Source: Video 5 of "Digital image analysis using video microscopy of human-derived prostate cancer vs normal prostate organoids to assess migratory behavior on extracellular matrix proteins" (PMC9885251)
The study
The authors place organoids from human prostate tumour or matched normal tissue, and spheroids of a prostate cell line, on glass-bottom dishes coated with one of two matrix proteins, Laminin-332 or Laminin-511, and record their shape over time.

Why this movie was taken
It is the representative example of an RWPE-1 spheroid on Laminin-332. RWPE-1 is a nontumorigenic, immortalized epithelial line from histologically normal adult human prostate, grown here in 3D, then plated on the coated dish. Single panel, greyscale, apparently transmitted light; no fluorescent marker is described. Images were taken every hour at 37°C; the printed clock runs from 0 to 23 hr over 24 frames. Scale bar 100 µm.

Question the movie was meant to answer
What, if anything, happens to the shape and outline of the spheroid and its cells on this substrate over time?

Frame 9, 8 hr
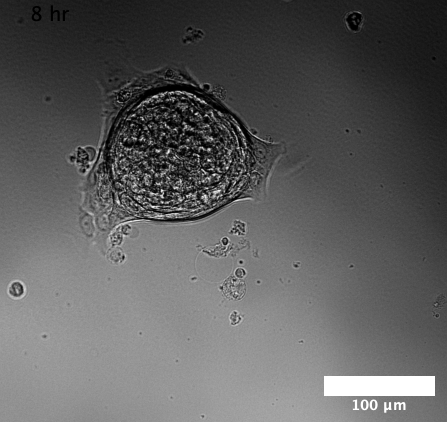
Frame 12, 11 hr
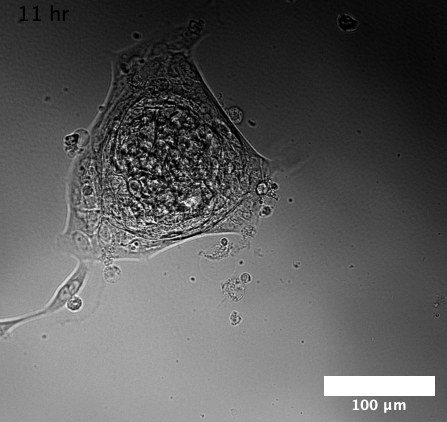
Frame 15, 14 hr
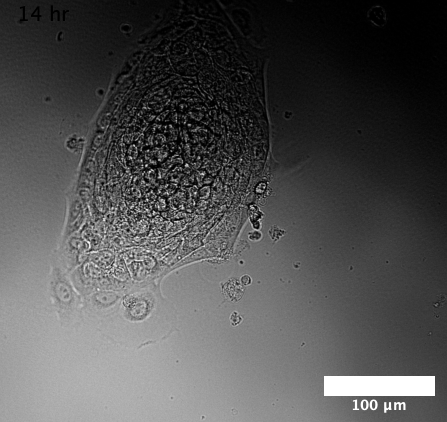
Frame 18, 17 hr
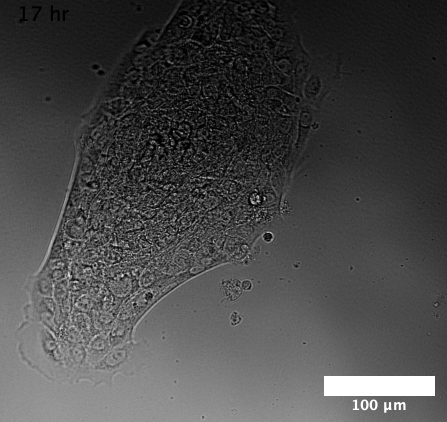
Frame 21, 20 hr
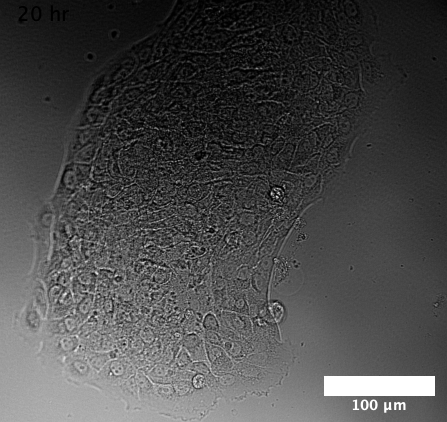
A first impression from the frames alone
A free, apparently binucleate cell joins the apron where a new leading lobe then forms. Seen: a spindle-shaped cell is first visible beside the lower corner at 11 hr. It lies well clear of the apron at 12 hr, touches it at 13 hr, and lies against the front with a broad lamella at 14 hr. Two nuclei are distinct at 15 hr, by when the lower front has pushed out as a lobe at that place. By 16-17 hr the cell is no longer separable from the front. Established: migrating epithelial groups can be led by distinct leader cells, and cadherin contacts can join cells that meet. Inference: a recruited outsider may have acted as leader or guide for the lobe. The front may instead have been advancing there anyway, and the cell may have left the same spheroid out of view. The background describes neither recruitment nor a leader role.

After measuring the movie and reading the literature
Stray two-nucleus cell joins a spreading cell sheet
In one movie, a loose cell with two nuclei came in from outside the picture, joined the edge of a spreading ball of prostate cells and stayed at the front for hours, but whether it made the sheet advance there is untested.

Whether the newcomer caused the lobe cannot be tested here: there is one such cell, in one movie, with no perturbation. What can be seen is that a loose cell joins the lower edge of an RWPE-1 spheroid flattening on Laminin-332. The field does not drift and no splice is seen. At 10 hr the ground beside the lower-left corner is empty. At 11 hr a spindle cell with two nuclei lies there, trailing a tail to the left picture edge. A round body that had sat still at the left for ten frames is gone from its place, and a matching one lies against the cell. It therefore probably came from the left rather than budding from the apron.

The first timeline needs three corrections. The two nuclei are distinct from 11 hr. The cell's tip already meets or nearly meets the apron at 11 hr; it then stands clear at 12 hr and bridges to the apron at 13 hr. And a two-nucleus pair can still be picked out at the front at 16 hr, probably to 18 hr. One cell with two nuclei, or two fresh daughters, remains open: a line lies between the nuclei at 13 and 15 hr.

The evidence on leading is mixed. In its favour, the corner did not advance downward from 9 to 11 hr and moved about 21 px in the hour after first touch or near-touch; the newcomer then holds the front with a broad lamella. Against it, the corner existed from about 6 hr and had its own lamella at 12 hr. The leap of about 49 um between 13 and 14 hr is mostly the newcomer's own body and lamella. Thereafter the edge advances at about 10 um/hr with no burst. Of two lobes followed, the top one formed faster, about 27 um/hr, with no stray in view. Of two sites with loose cells at the front, only the lower formed an obvious lobe. These counts are too small to show or exclude an association.

In Video 6, the same line on Laminin-511, a cell leaves and loose cells later seem to be taken back. The newcomer may likewise be a former member. The other four movies gave no clear match.

The paper reports only circularity and area; Figure 1, Fig S1 and the Word supplement do not show this event. The nearest opened work has leaders arising from within the sheet (PMC6110746). My reading, about 65%: routine incorporation, with a contribution by the newcomer possible but unproven.

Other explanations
(a) The outsider acts as leader and helps cause the lobe: about 20%. For: place, lamella, front position, and downward advance starting only after first touch. Against: corner predates it, no later burst, 1 of 2 lobes forms without a stray. Untested: n = 1, no perturbation.
(b) It lies over or under the sheet rather than joining it: about 10%. Against: flush outline and sheet cells directly behind at 14-15 hr. No junction marker.
(c) Drift, focus or splice artefact: under 3%.
Separate questions, compatible with any of these. Origin in this same spheroid, out of view: about 35%; for, a departure of this kind in Video 6; against, the corner area is empty at 9-10 hr and the cell arrives from the left. Two just-divided daughters rather than one two-nucleus cell: about 35%; for, a line between nuclei at 13 and 15 hr; against, one spindle body, one lamella and interphase-like nucleoli for at least 4 hr. No membrane marker, so open.

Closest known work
Nearest opened: PMC6110746 (passages). MDCK leader cells emerge at a sheet margin, each with an outgrowth behind it, selected by pulling from followers before they protrude. Same: a front cell with a broad lamella at the head of an outgrowth. Different: that leader comes from within the sheet. Left as new: only that the front cell of one lobe here arrived from outside (n = 1), not that it leads.
PMC9091983 (opened by passages): commentary on p53/p21 raising leader behaviour in monolayers. Different: molecular, no joining cell; two-nucleus cells do not appear in the passages returned.
PMC13597085 (abstract opening only): fused multinucleate cells speed Drosophila wound repair; no outsider.
PMC6176993 (abstract opening only): collective to single-cell invasion from breast spheroids; departure, not joining.
PMC4776176 (abstract opening only): endothelial leader cells; no outsider described.

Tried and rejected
Two texture-based outline segmentations with ray distances merged debris, shading and free cells with the sheet; their numbers were rejected for by-eye coordinates. Template tracking of the round body beyond 12 hr failed (scores below 0.5, wrong places). My first argument that the corner was advancing before any contact was withdrawn: measured downward advance starts only after the 11 hr touch or near-touch. The upper-right bulge at 16-19 hr was not counted as a lobe with or without a stray, because its front cells could not be assigned. Eight searches found no direct match in titles and abstract openings, which is not proof of absence.

